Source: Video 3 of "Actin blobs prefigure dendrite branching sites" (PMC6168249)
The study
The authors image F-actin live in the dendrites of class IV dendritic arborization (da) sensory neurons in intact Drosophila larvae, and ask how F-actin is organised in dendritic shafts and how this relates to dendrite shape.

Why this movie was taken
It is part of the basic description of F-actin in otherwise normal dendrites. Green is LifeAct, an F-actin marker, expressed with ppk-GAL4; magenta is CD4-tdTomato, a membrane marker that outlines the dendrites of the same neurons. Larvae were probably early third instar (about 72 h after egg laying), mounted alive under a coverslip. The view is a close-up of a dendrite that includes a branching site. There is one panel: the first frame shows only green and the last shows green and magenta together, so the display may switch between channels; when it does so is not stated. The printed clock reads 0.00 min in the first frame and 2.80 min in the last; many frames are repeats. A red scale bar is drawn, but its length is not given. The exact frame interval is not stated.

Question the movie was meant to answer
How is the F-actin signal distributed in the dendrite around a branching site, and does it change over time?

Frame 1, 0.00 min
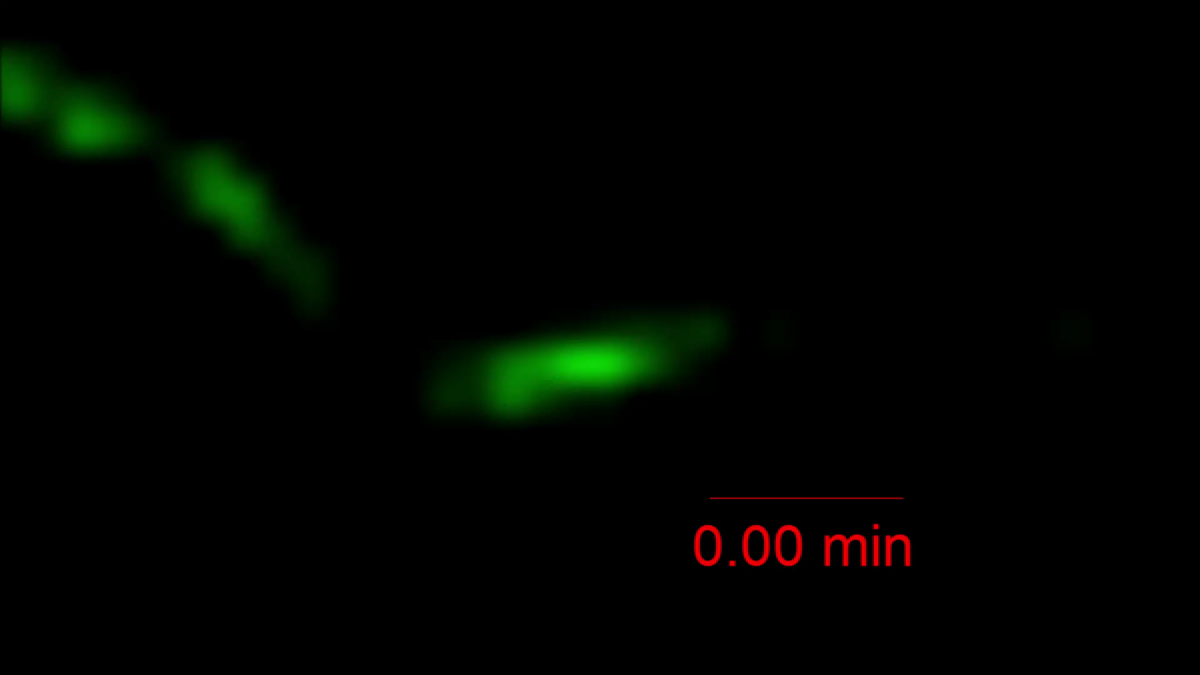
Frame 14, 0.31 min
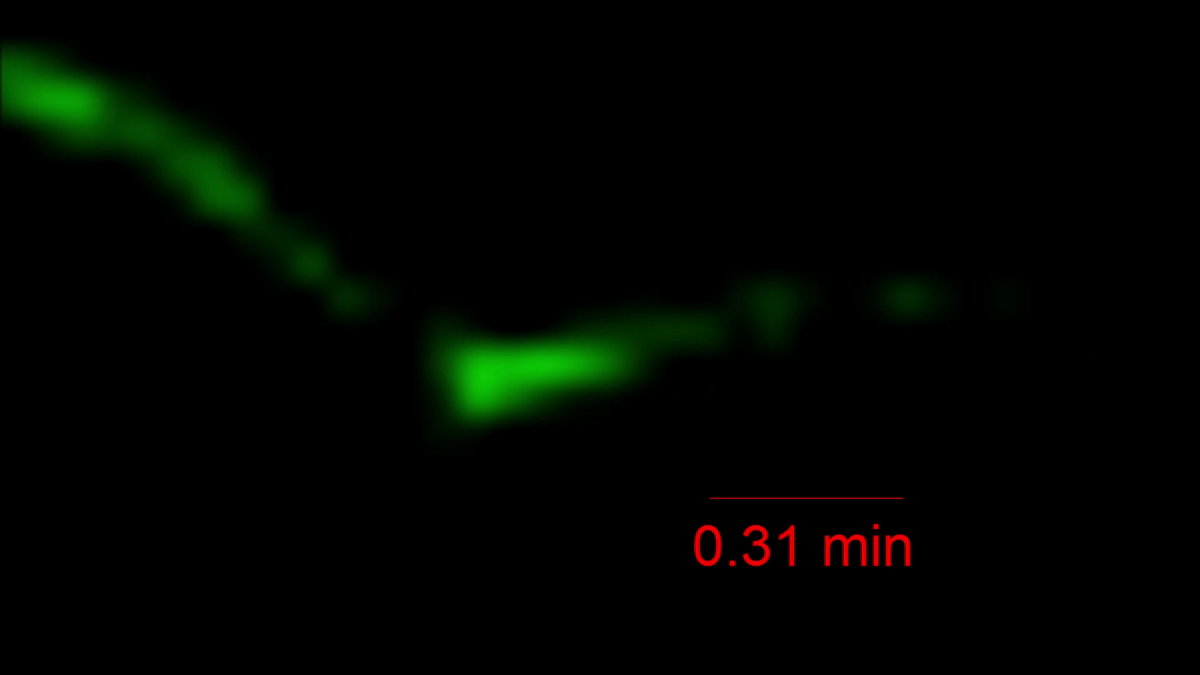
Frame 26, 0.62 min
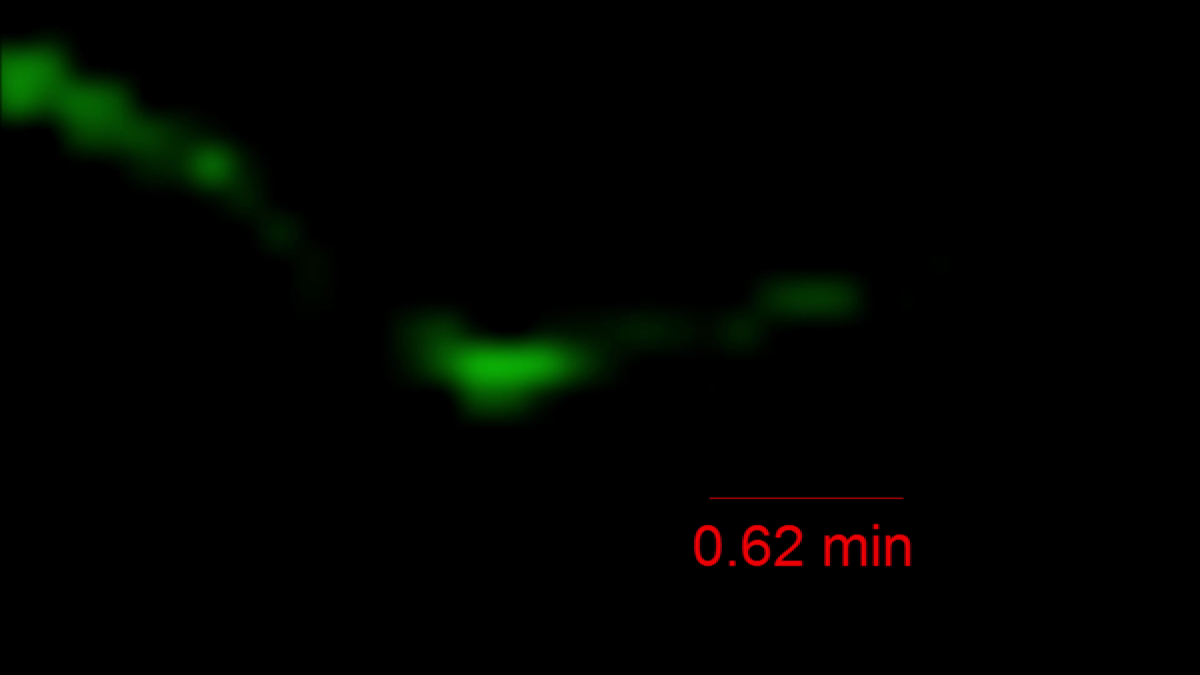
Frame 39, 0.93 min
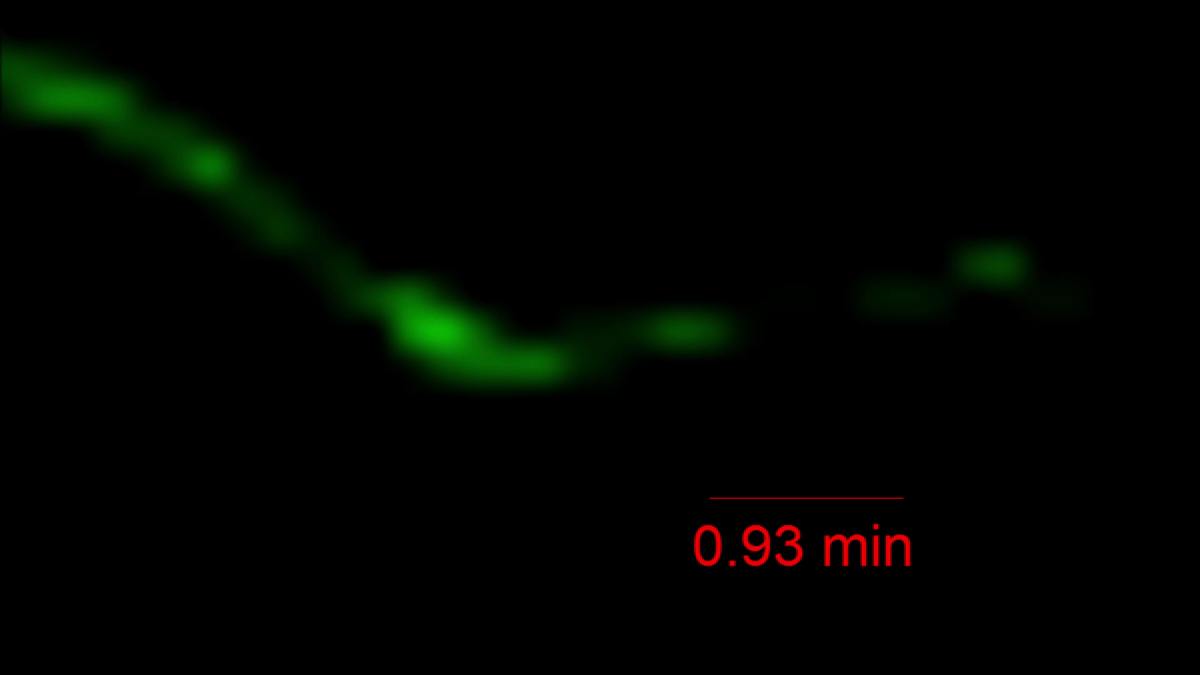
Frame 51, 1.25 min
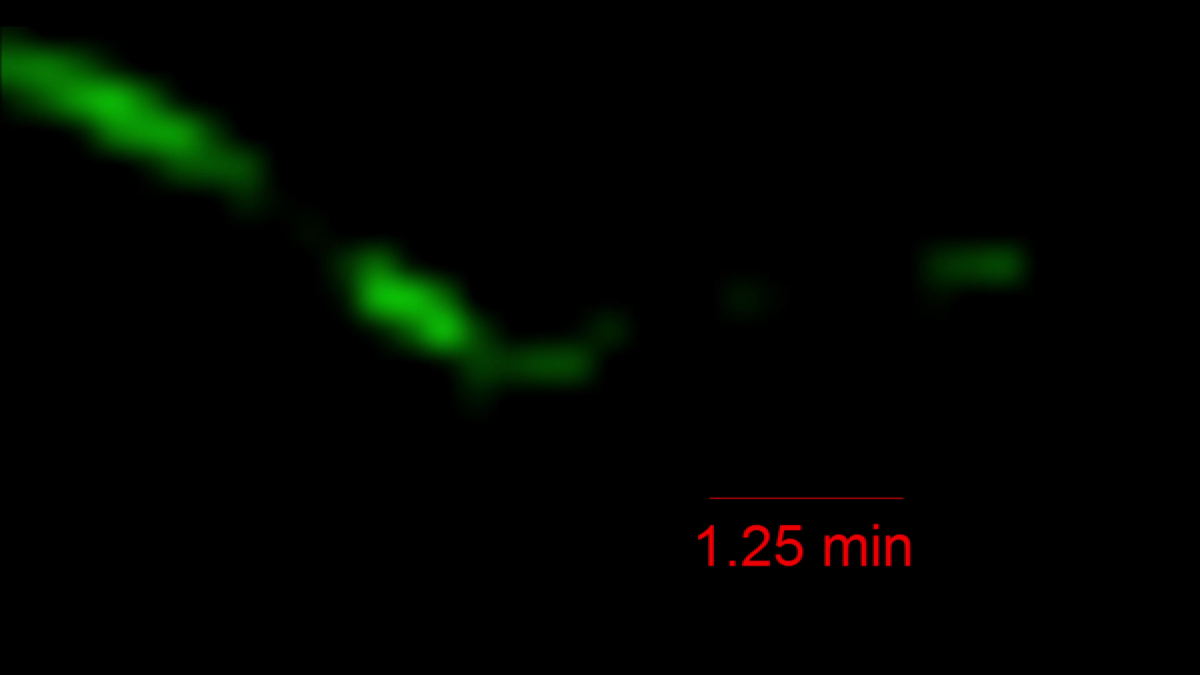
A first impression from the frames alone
F-actin pool appears to cross an existing branch point without a resolved stop and bypass the side branch. Frames: the strongest LifeAct patch lies just beyond the junction in one arm (0.00 min), at the junction edge (0.31), on it (0.62), mostly in the opposite arm (0.93), then moves farther out at every step to 2.18 min. It covers about 1.6 scale bars while the junction barely moves (paired views, frames 126-225). No step shows it halted at the junction, and no comparable amount enters the side branch. Established: moving F-actin blobs, in both directions, are described in these dendrites, with pauses where new branches then grow, so movement alone is not new. Inference: an existing junction may be neither a trap nor an even splitter for such a pool, perhaps because the two main arms share a continuous cytoskeletal track or cortex. Assembly ahead with disassembly behind would look the same, and this is one pool at one branch point.

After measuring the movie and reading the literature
F-actin blob crosses a dendrite branch point
In one fly sensory neuron, a moving patch of actin passes through a fork in a dendrite from one branch into another with little entering the third, short branch, and the passage itself is the event the source paper presents with this movie.

What is missing comes first: whether filaments travel, how long a blob waits at a fork, and how often it enters each arm cannot be tested with these movies.

In these sensory neurons F-actin gathers into patches a few micrometres long, called actin blobs, that move both ways along dendrites. The first reader noticed one crossing a fork and skipping the short third branch.

The crossing is real, for one blob. At first most nearby LifeAct lies in the right arm; by 0.31 min the junction holds the largest share; by 1.25 min nearly all is in the left arm. Both edges advance through the first five samples, and the peak moves about 1.7 scale bars by 2.18 min. The membrane marker shows no such wave, so drift cannot explain it.

'Without a stop' is not established. The peak is on the junction in both the 0.31 and 0.62 min samples, about 19 s apart. Side-branch avoidance holds better: in all five samples of the crossing, the side branch has almost no LifeAct where equally bright membrane in the right arm has some. Against this, the next two samples show no difference, the third cannot be tested, and the side branch fills at 2.49 min. It is not barred to actin.

Of five other movies, one shows a full crossing. In Video 7 a blob comes down a side branch, lingers at its base, and enters mainly one parent arm, with some signal left behind and a brief rise in the other arm. In Video 2 a blob already at a fork stays near it for about a minute, then leaves mainly by one arm. So uneven exit is seen in 2 of 2 full crossings, and delay-free passage in neither movie where waiting could be judged.

The paper already reports this movie as 'the passage of an actin blob through a branching site', describes turning from terminal to mother dendrite, and follows the same blob, marked retrograde, in Figure 1E. A blob heading toward the cell body would be expected to continue into the parent; this inference makes the bypass ordinary. The suggested shared track is untested, and a microtubule version is disfavoured by Figure S1F.

What is left unprinted, as far as I could find, is the near-empty side branch in one event, and any count of exits and waiting times. Photoconverting actin in blobs approaching many forks, imaged each second, would decide it.

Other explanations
1. Assembly ahead and disassembly behind rather than travel of the same filaments: about 50% as the mechanism; untestable here. It does not contradict the best explanation, which is operational.
2. One pool vanishing and an unrelated one appearing across the fork: about 7%. FOR: 19 s sampling, patchy actin. AGAINST: five successive overlapping patches with both edges moving the same way.
3. Drift, focus or display artefact: about 3%. FOR: fading, a few tens of pixels of drift. AGAINST: membrane does not move with the actin.
4. A brief pause at the junction: about 40%. FOR: peak unchanged 0.31-0.62 min; delay in Videos 2 and 7. AGAINST: edges advance in that interval.
5. Side branch merely too thin or dim to show actin: about 10%. FOR: dim membrane; the dim far right arm also reads near zero at 0.00 min. AGAINST: near right arm at the same membrane brightness shows actin in all five crossing samples, and the side branch itself does at 2.49 min.

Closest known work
Nearest: PMC6168249 (opened), the source: same event, same movie, plus blob speed, size, direction and stalling before branching. Left over as new: only that the short third arm stays nearly free of LifeAct during the crossing, one event, not discussed in the passages read.
PMC12516318 (opened by search words): class IV neurons, motile LifeAct blobs arrive at about half of new-branch sites; new branching, not passage of existing forks.
PMC8534399 (opened by search words): review; only the reference entry matched.
PMC5372798 and PMC4805541 (not opened; openings only): actin waves from soma to neurite tips in early-stage neurons.
PMC5940173 (not opened): microtubule steering at Drosophila dendrite branch points; a different filament.
PMC6168268, commentary on the source: not available.

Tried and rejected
A first kymograph script failed on syntax and was replaced. Cross-correlation drift and the brightest-membrane junction were unstable, so I fitted the two arms and then used a fixed junction. The automatic segment at 1.56 min merged with the next blob, so its centroid is rejected, as is the 2.49 min peak. The membrane-matched test is void at 2.18 min (7 pixels). A rough scale by eye from the figure bar was not good enough, so no speed is given. Video 8 zone shares mix two blobs and a retracting branch. My earlier '2 clear of 5' is narrowed to 1 full crossing, because Video 2 starts with the blob already at the fork.

